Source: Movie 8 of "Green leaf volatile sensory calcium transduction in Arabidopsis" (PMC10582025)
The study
The authors expose Arabidopsis plants carrying a calcium sensor to volatiles from damaged leaves, or to single pure volatiles, and image calcium in the receiving leaves. Z-3-HAL, (Z)-3-hexenal, is a six-carbon aldehyde made by wounded leaves.

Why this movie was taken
It is one of a set using lines that express the sensor in different leaf tissues (epidermis, vasculature, mesophyll or guard cells). Here GCaMP3 (green, brighter when cytosolic calcium rises) is driven by the GC1 promoter, to express it in guard cells. A roughly two-week-old plant is used. In the method, 10 µl of Z-3-HAL solution in DMSO is put in a cut plastic tube 5 mm from the tip of leaf 1; the rounded object at the right edge is presumably that tube. Single panel, whole-leaf view. The printed clock runs from 0 to 1200 s; in related figures 0 s is the application. No scale bar is visible in the frames seen.

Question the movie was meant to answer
Does the guard-cell calcium signal change after Z-3-HAL is placed nearby, and if so, when and where in the leaf?

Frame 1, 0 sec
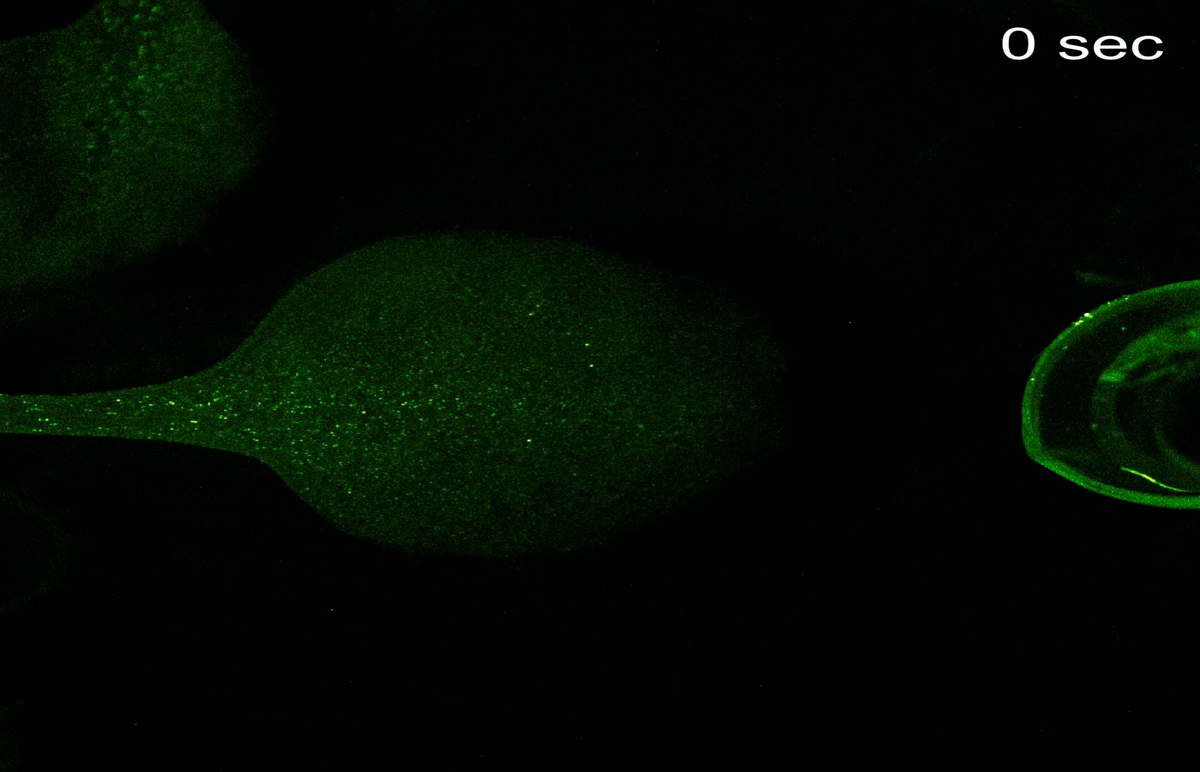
The receiving leaf carries its calcium sensor in its guard cells, the paired cells that swell or shrink to open or close each stomatal pore. GCaMP3 is a GFP fused to calmodulin and a calmodulin-binding peptide, and it brightens when cytosolic calcium binds it. In other work, resting plant cytosol sits near 100 nM calcium, and guard cells raise it through channels in the plasma membrane and internal stores when signals such as abscisic acid or microbial molecules drive closure. Mature guard cells largely lack open plasmodesmata, so each pair probably has to sense the volatile itself or receive a signal through the cell wall. Z-3-hexenal should diffuse from the tube through air, reaching the tip first and entering through open pores. The experiment asks whether that contact raises guard-cell calcium.

For now the leaf appears to be at baseline. Scattered points, probably individual stomata, are densest and brightest in the petiole and along the midrib toward the blade base, while the tip facing the tube is faint. One frame cannot separate calcium from sensor expression, stomatal density or focus on a curved blade, and the diffuse glow may be partly autofluorescence. The neighbouring leaf shows similar points. Only a rise from this pattern would indicate a response.

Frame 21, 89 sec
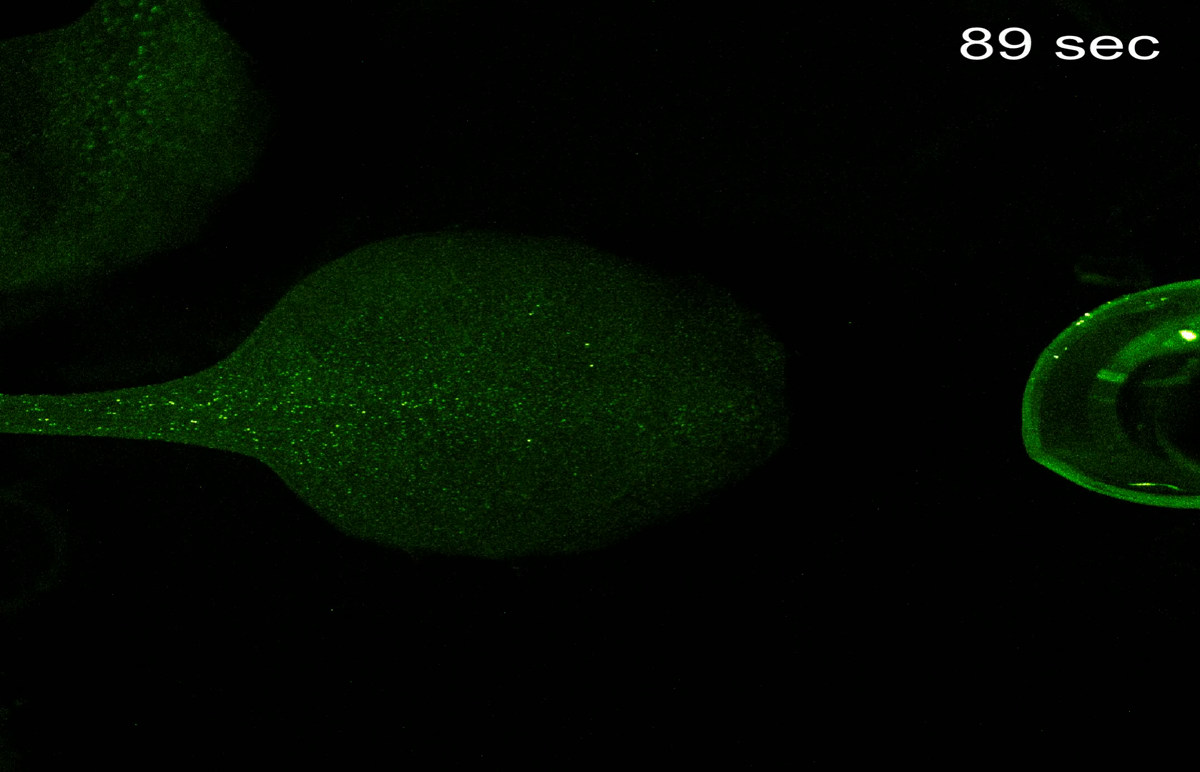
Guard cells at the leaf tip are probably beginning to raise cytosolic calcium. All tissues and the tube brighten together over the first 12 s, so that step is a change in lighting. After it the petiole, blade base and neighbouring leaf stay flat, while the tip alone keeps rising, faintly from about 48 to 57 s and with distinct GCaMP3 points by 75 to 89 s. The change is confined to the end facing the tube, as expected if Z-3-hexenal arrives there first.

A small molecule should cross 5 mm of still air within seconds. The delay of about a minute therefore probably reflects slow release from DMSO, build-up to an effective dose, and the steps between aldehyde uptake and channel opening. Calcium could enter through plasma-membrane channels or leave internal stores; this sensor cannot tell which.

The rise is still weak. A slight lift of the curved tip into focus could mimic it, though the leaf outline barely moves. Further brightening or spread toward the base would strengthen the calcium reading.

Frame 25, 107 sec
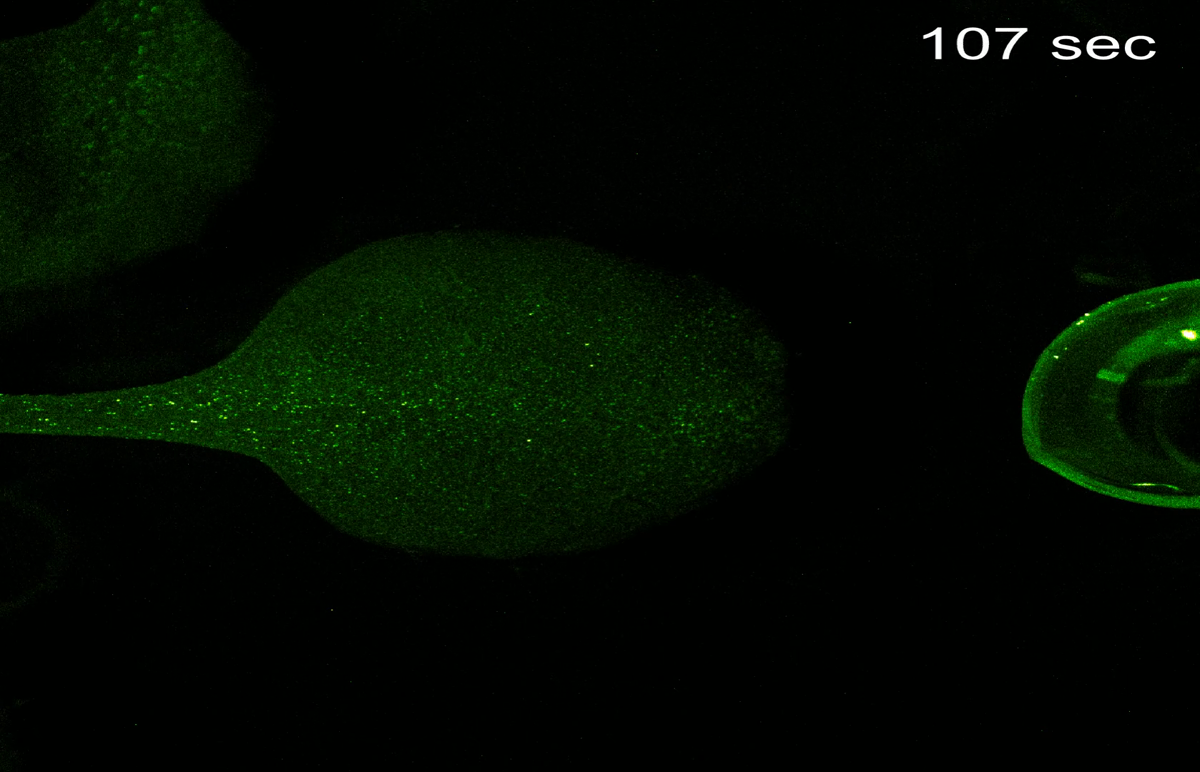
More guard cells near the tip are now raising cytosolic calcium, which strengthens the case for a real response. GCaMP3 points there grow brighter and more numerous between 89 and 107 s, and they now extend from the end of the midrib to the tip's margins, including a shoulder that was almost dark. The petiole, blade base and neighbouring leaf show no matching rise, so overall brightness flicker does not explain it. The tip outline also holds still, making a lift into focus less likely.

The signal builds gradually as separate points, with no sharp front moving toward the base. That would fit stomata responding individually as the local Z-3-hexenal dose passes each one's threshold, though a signal relayed through neighbouring tissue is not excluded. In other work, guard-cell calcium activates kinases that open anion channels and promote closure; pore width cannot be judged at this scale.

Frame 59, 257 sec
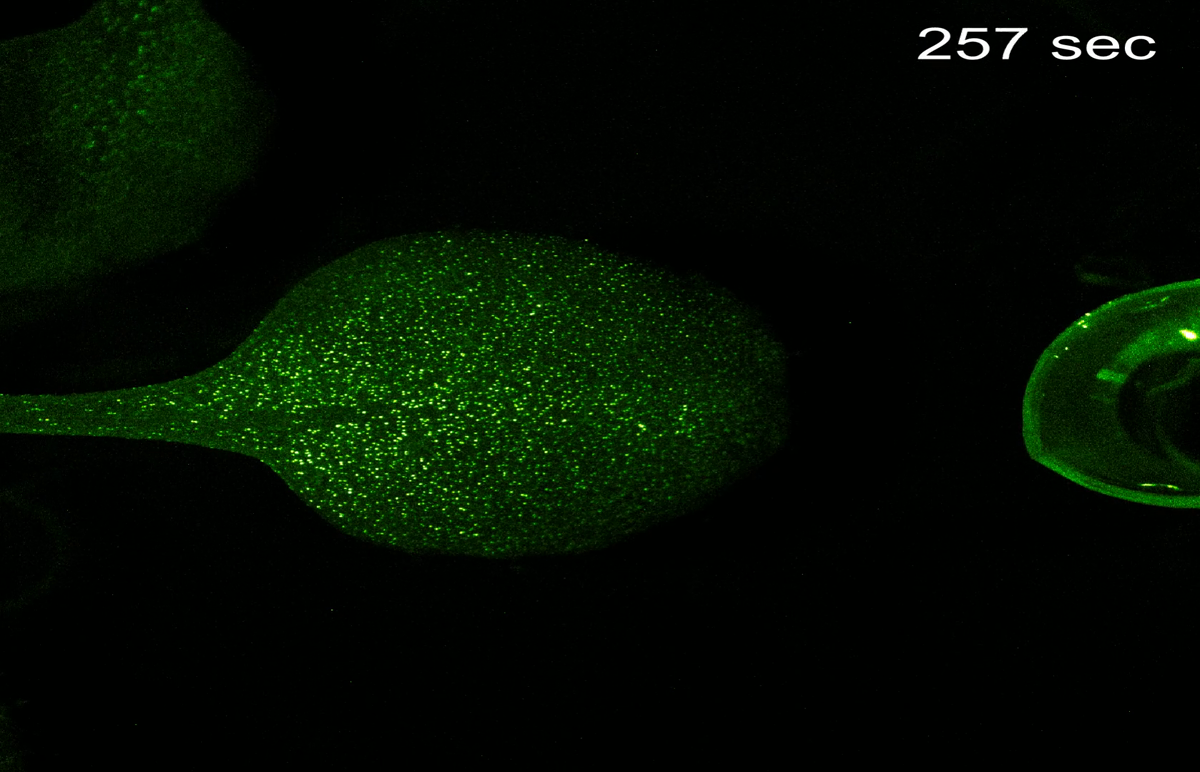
Guard cells across almost the whole blade have now raised cytosolic calcium, recruited from tip toward base. GCaMP3 points reach half of their rise near the tip by about 107 to 120 s, in mid-blade by about 183 s, and at the blade base by about 228 s, with one basal shoulder lagging. The petiole and neighbouring leaf show no comparable rise.

Taking the 5 mm gap as a scale, the response travels very roughly 0.08 mm/s. That is at the slow end of the 0.06 to 1 mm/s reported for vascular calcium waves in other work (PMC9586480), so speed alone does not rule out a vascular route. The lamina brightens broadly, however, and the guard cells along the basal midrib do not lead. Z-3-hexenal accumulating to threshold farther along the leaf is probably the simplest explanation, though relay through other tissues is not excluded.

The faint lamina at baseline evidently held many sensor-bearing stomata at low calcium, so its dimness did not mean they were sparse. Most basal points stay bright to 257 s, suggesting a sustained rise, although brief oscillations could be missed.

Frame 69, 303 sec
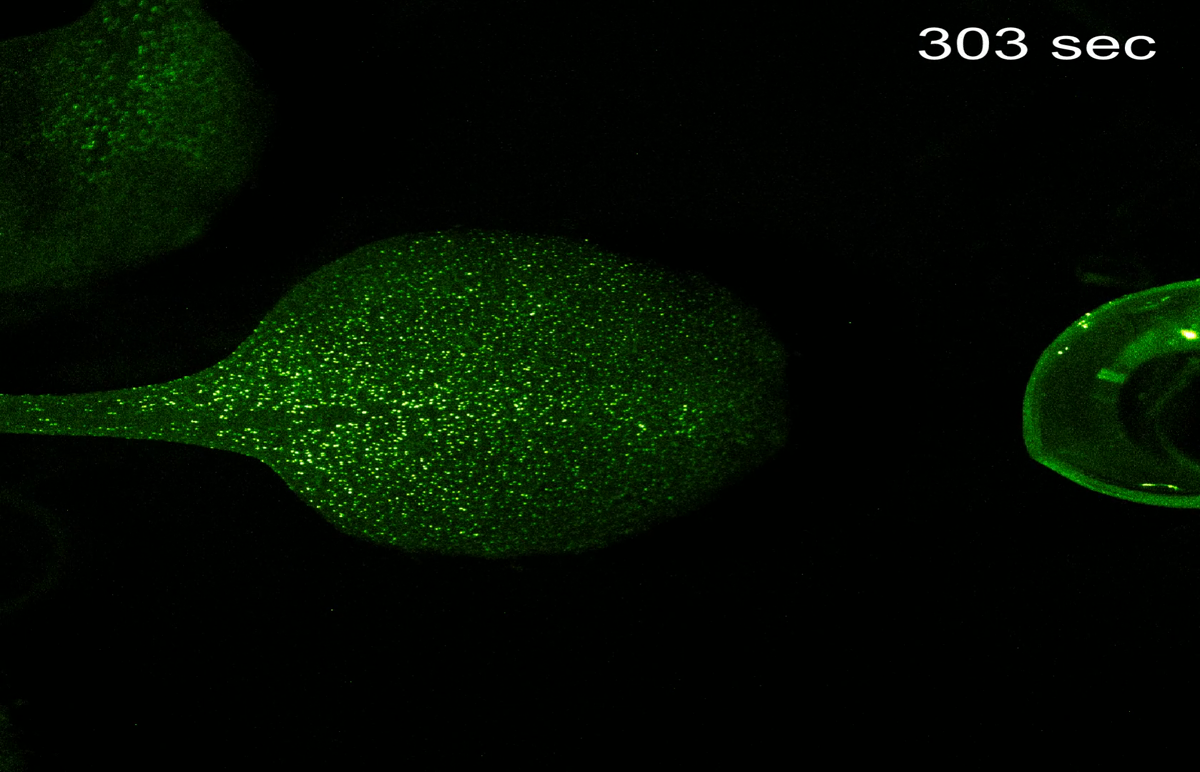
Guard cells at the far end of the gradient are now joining in, including some on the neighbouring leaf. Its GCaMP3 points become clearer from about 281 s and are brightest at 303 s, while its outline stays put, so a focus shift is less likely. Points at the blade-petiole junction and along the adjoining petiole also strengthen modestly, and the basal shoulder that lagged is filling in.

The neighbouring leaf lies farther from the tube, so its late, weaker rise fits Z-3-hexenal spreading through the air and reaching threshold there last. A signal travelling through the plant from the exposed leaf is not excluded: the petiole brightens over the same interval, and the order of the two is unclear.

Across the exposed blade, most guard cells keep calcium high, with no clear return to baseline even in the distal half. Continued aldehyde supply probably sustains calcium entry or release against the pumps that remove it, though slow recovery would look similar so far.

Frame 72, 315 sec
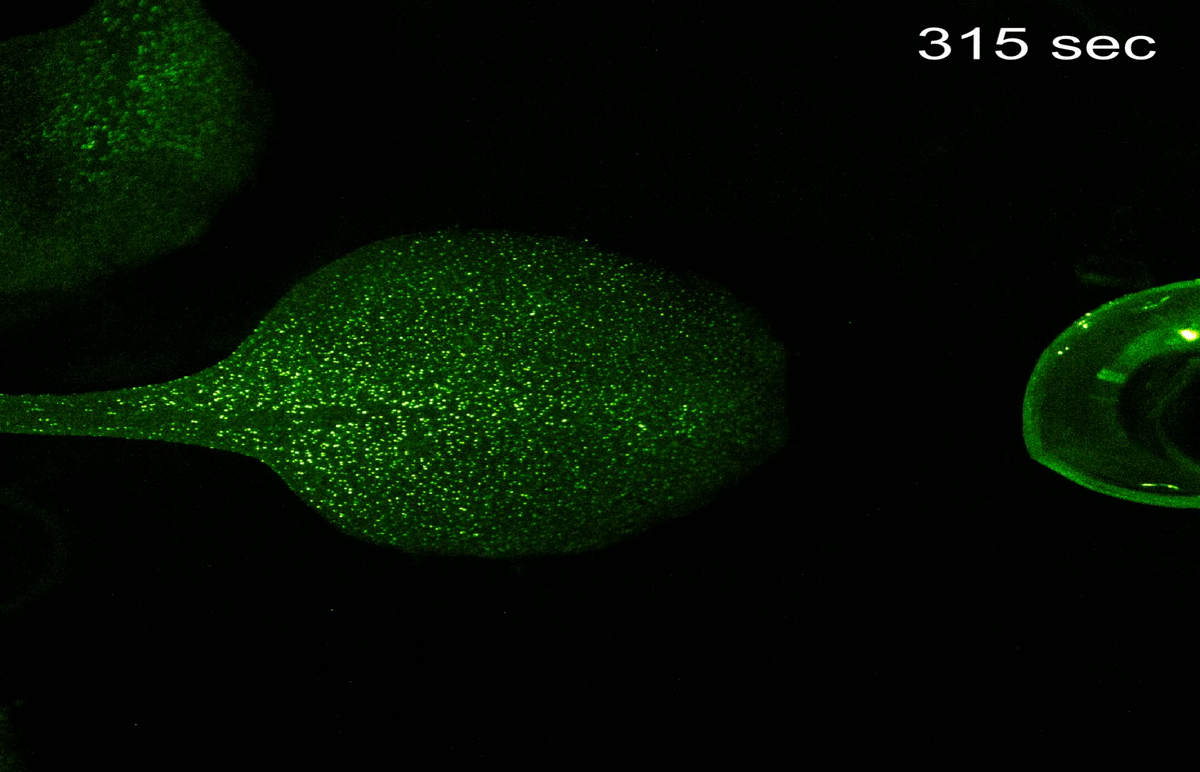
Guard cells on the exposed blade hold their raised calcium over these 12 s, with no new region clearly joining. GCaMP3 points keep nearly the same pattern, strongest from the blade base into the middle and weaker at the tip. Small differences are no larger than the frame-to-frame flicker, which also affects the tube. The blade seems to have reached a plateau, in which calcium entering the cytosol roughly balances removal by pumps and exchangers. Individual stomata could still oscillate out of step, which this view would average out.

The tip responded first yet is dimmer than the base, but it was also dimmer at rest, so this need not mean a smaller rise or earlier recovery.

On the neighbouring leaf, points look slightly stronger by 312 to 315 s, consistent with its late response continuing. The gain is small, and a slight leaf movement could contribute, so it does not yet separate airborne Z-3-hexenal from a signal through the plant.

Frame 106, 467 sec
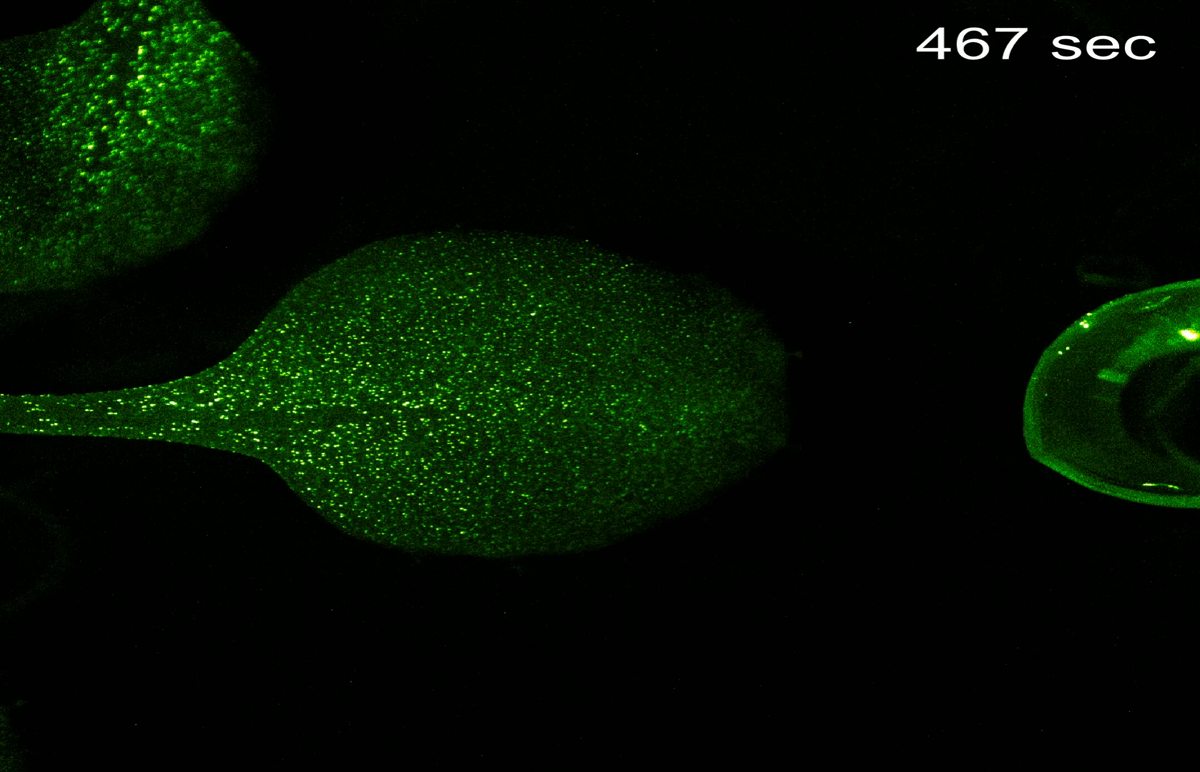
Guard cells on the neighbouring leaf are now responding clearly, while those on the exposed blade begin to fall from their plateau. On the neighbour, GCaMP3 points strengthen from about 343 s, intensify markedly by 392 to 418 s and stay high to 467 s, while its outline does not shift, so the weak rise noted earlier was real calcium signalling. Guard cells along the petiole also brighten progressively.

The fall on the exposed blade is graded. By about 470 s the points have lost roughly a third of their peak rise near the tip, a fifth in mid-blade and a seventh at the base. Cells that responded first are therefore recovering furthest, probably because pumps and exchangers outpace entry as they desensitise or local Z-3-hexenal declines. The simultaneous rises elsewhere argue against a general loss of light. Over the same period the tissue between distal stomata slowly brightens from about 330 s, so a second, diffuse signal is starting where exposure was greatest.

The late rise in the neighbour fits airborne spread. Petiole and neighbour overlap too closely here to exclude a signal through the plant, but in the study's companion recording with one leaf walled off and exposed, the other leaves stayed flat.

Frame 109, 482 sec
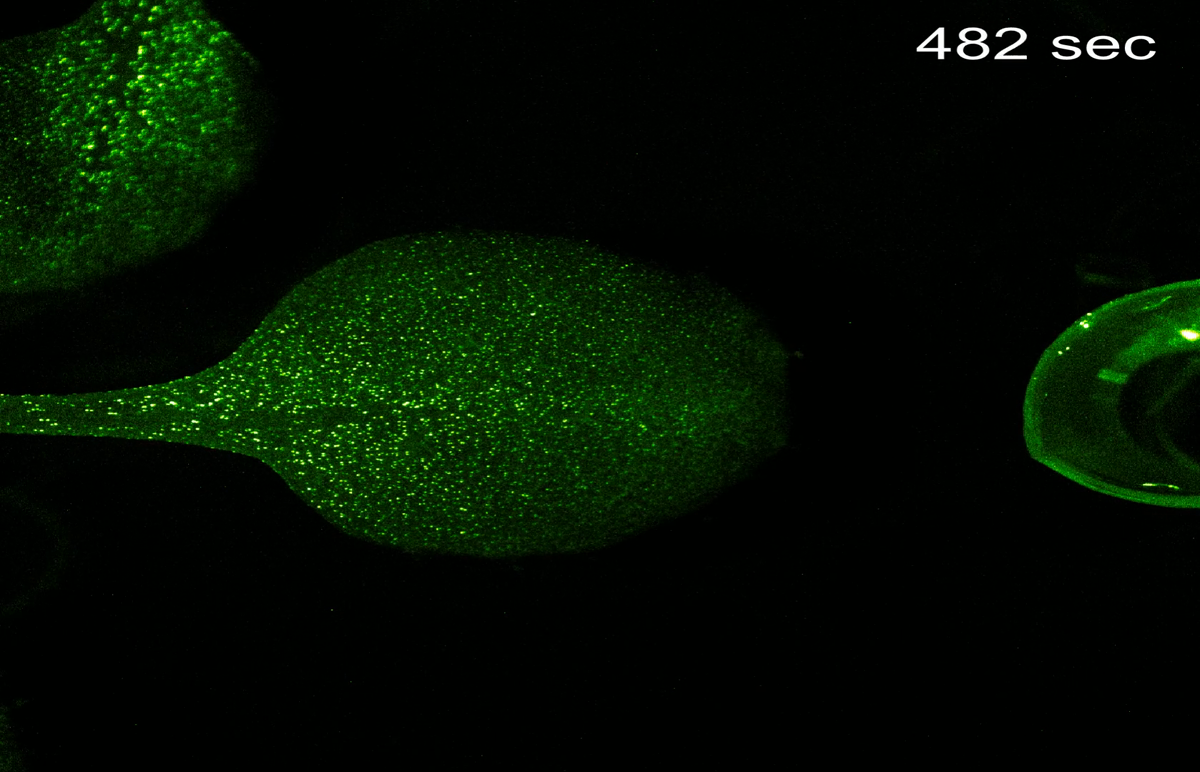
Guard cells in all the responding regions hold their calcium nearly steady over these 15 s, with no new region joining and none clearly recovering. The same individual GCaMP3 points stay bright along the petiole, at the blade base and on the neighbouring leaf, and the small differences elsewhere are no larger than flicker between frames.

GCaMP3 releases calcium within about a second in other work, so this persistence probably reflects cytosolic calcium that is still raised, with continued entry or release nearly matching removal, and not a slow sensor. The decline noted in the middle and distal blade must therefore be gradual, since it does not visibly advance here. That fits slowly fading aldehyde supply or desensitisation better than an abrupt shut-off of calcium channels.

The points that can be followed show no rapid calcium spiking, but guard-cell oscillations in other work often take minutes per cycle, so this interval is too short to exclude them.

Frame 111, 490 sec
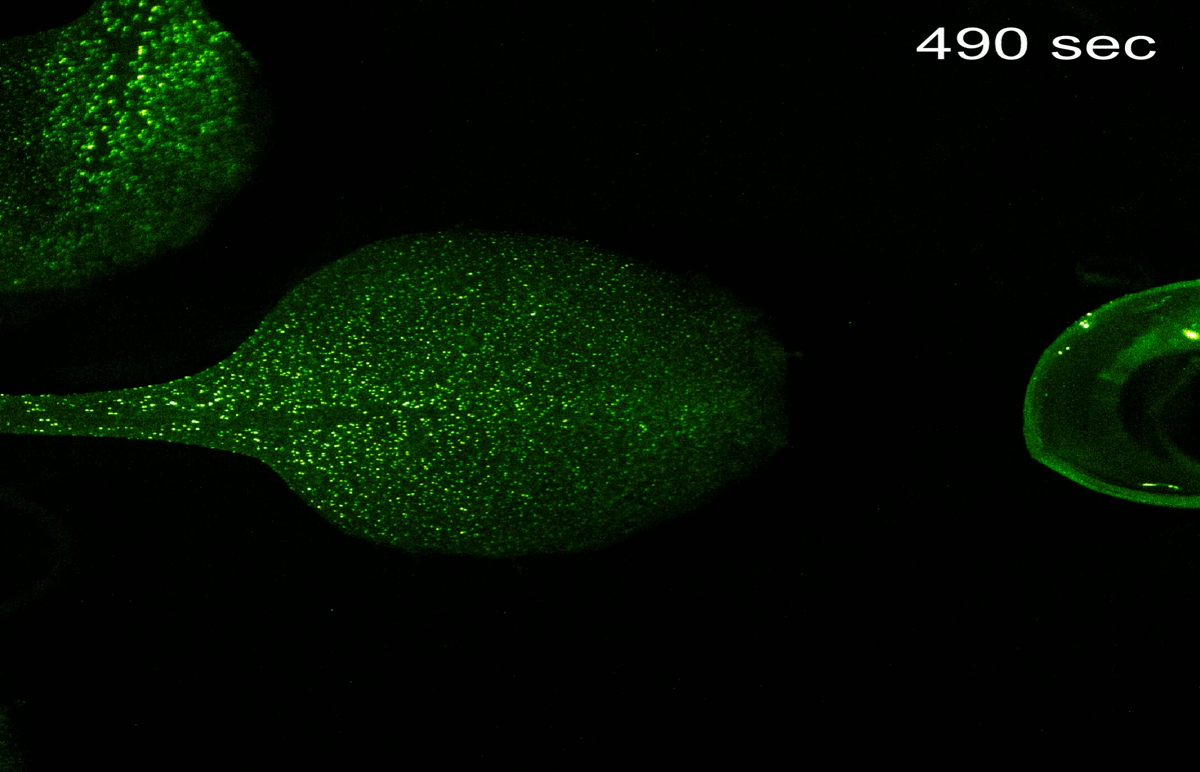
Guard cells in the petiole, blade and neighbouring leaf do not visibly change their calcium state over these 8 s. The same GCaMP3 points stay bright at the blade base and along the petiole. The exposed leaf dims by about a tenth or more at 485 s and has only partly returned by 490 s, but the tube dims in step, so this is a change in lighting and not a calcium dip shared by the stomata.

The guard cells at the blade base have now stayed bright for nearly four minutes, apart from any changes too small or local to resolve here. That duration probably requires continuing calcium entry or release, because pumps and exchangers would otherwise be expected to clear a single brief pulse sooner. Lingering Z-3-hexenal could sustain it, as could signalling that outlasts the aldehyde. Removing the source would help separate these, but the tube remains in place.

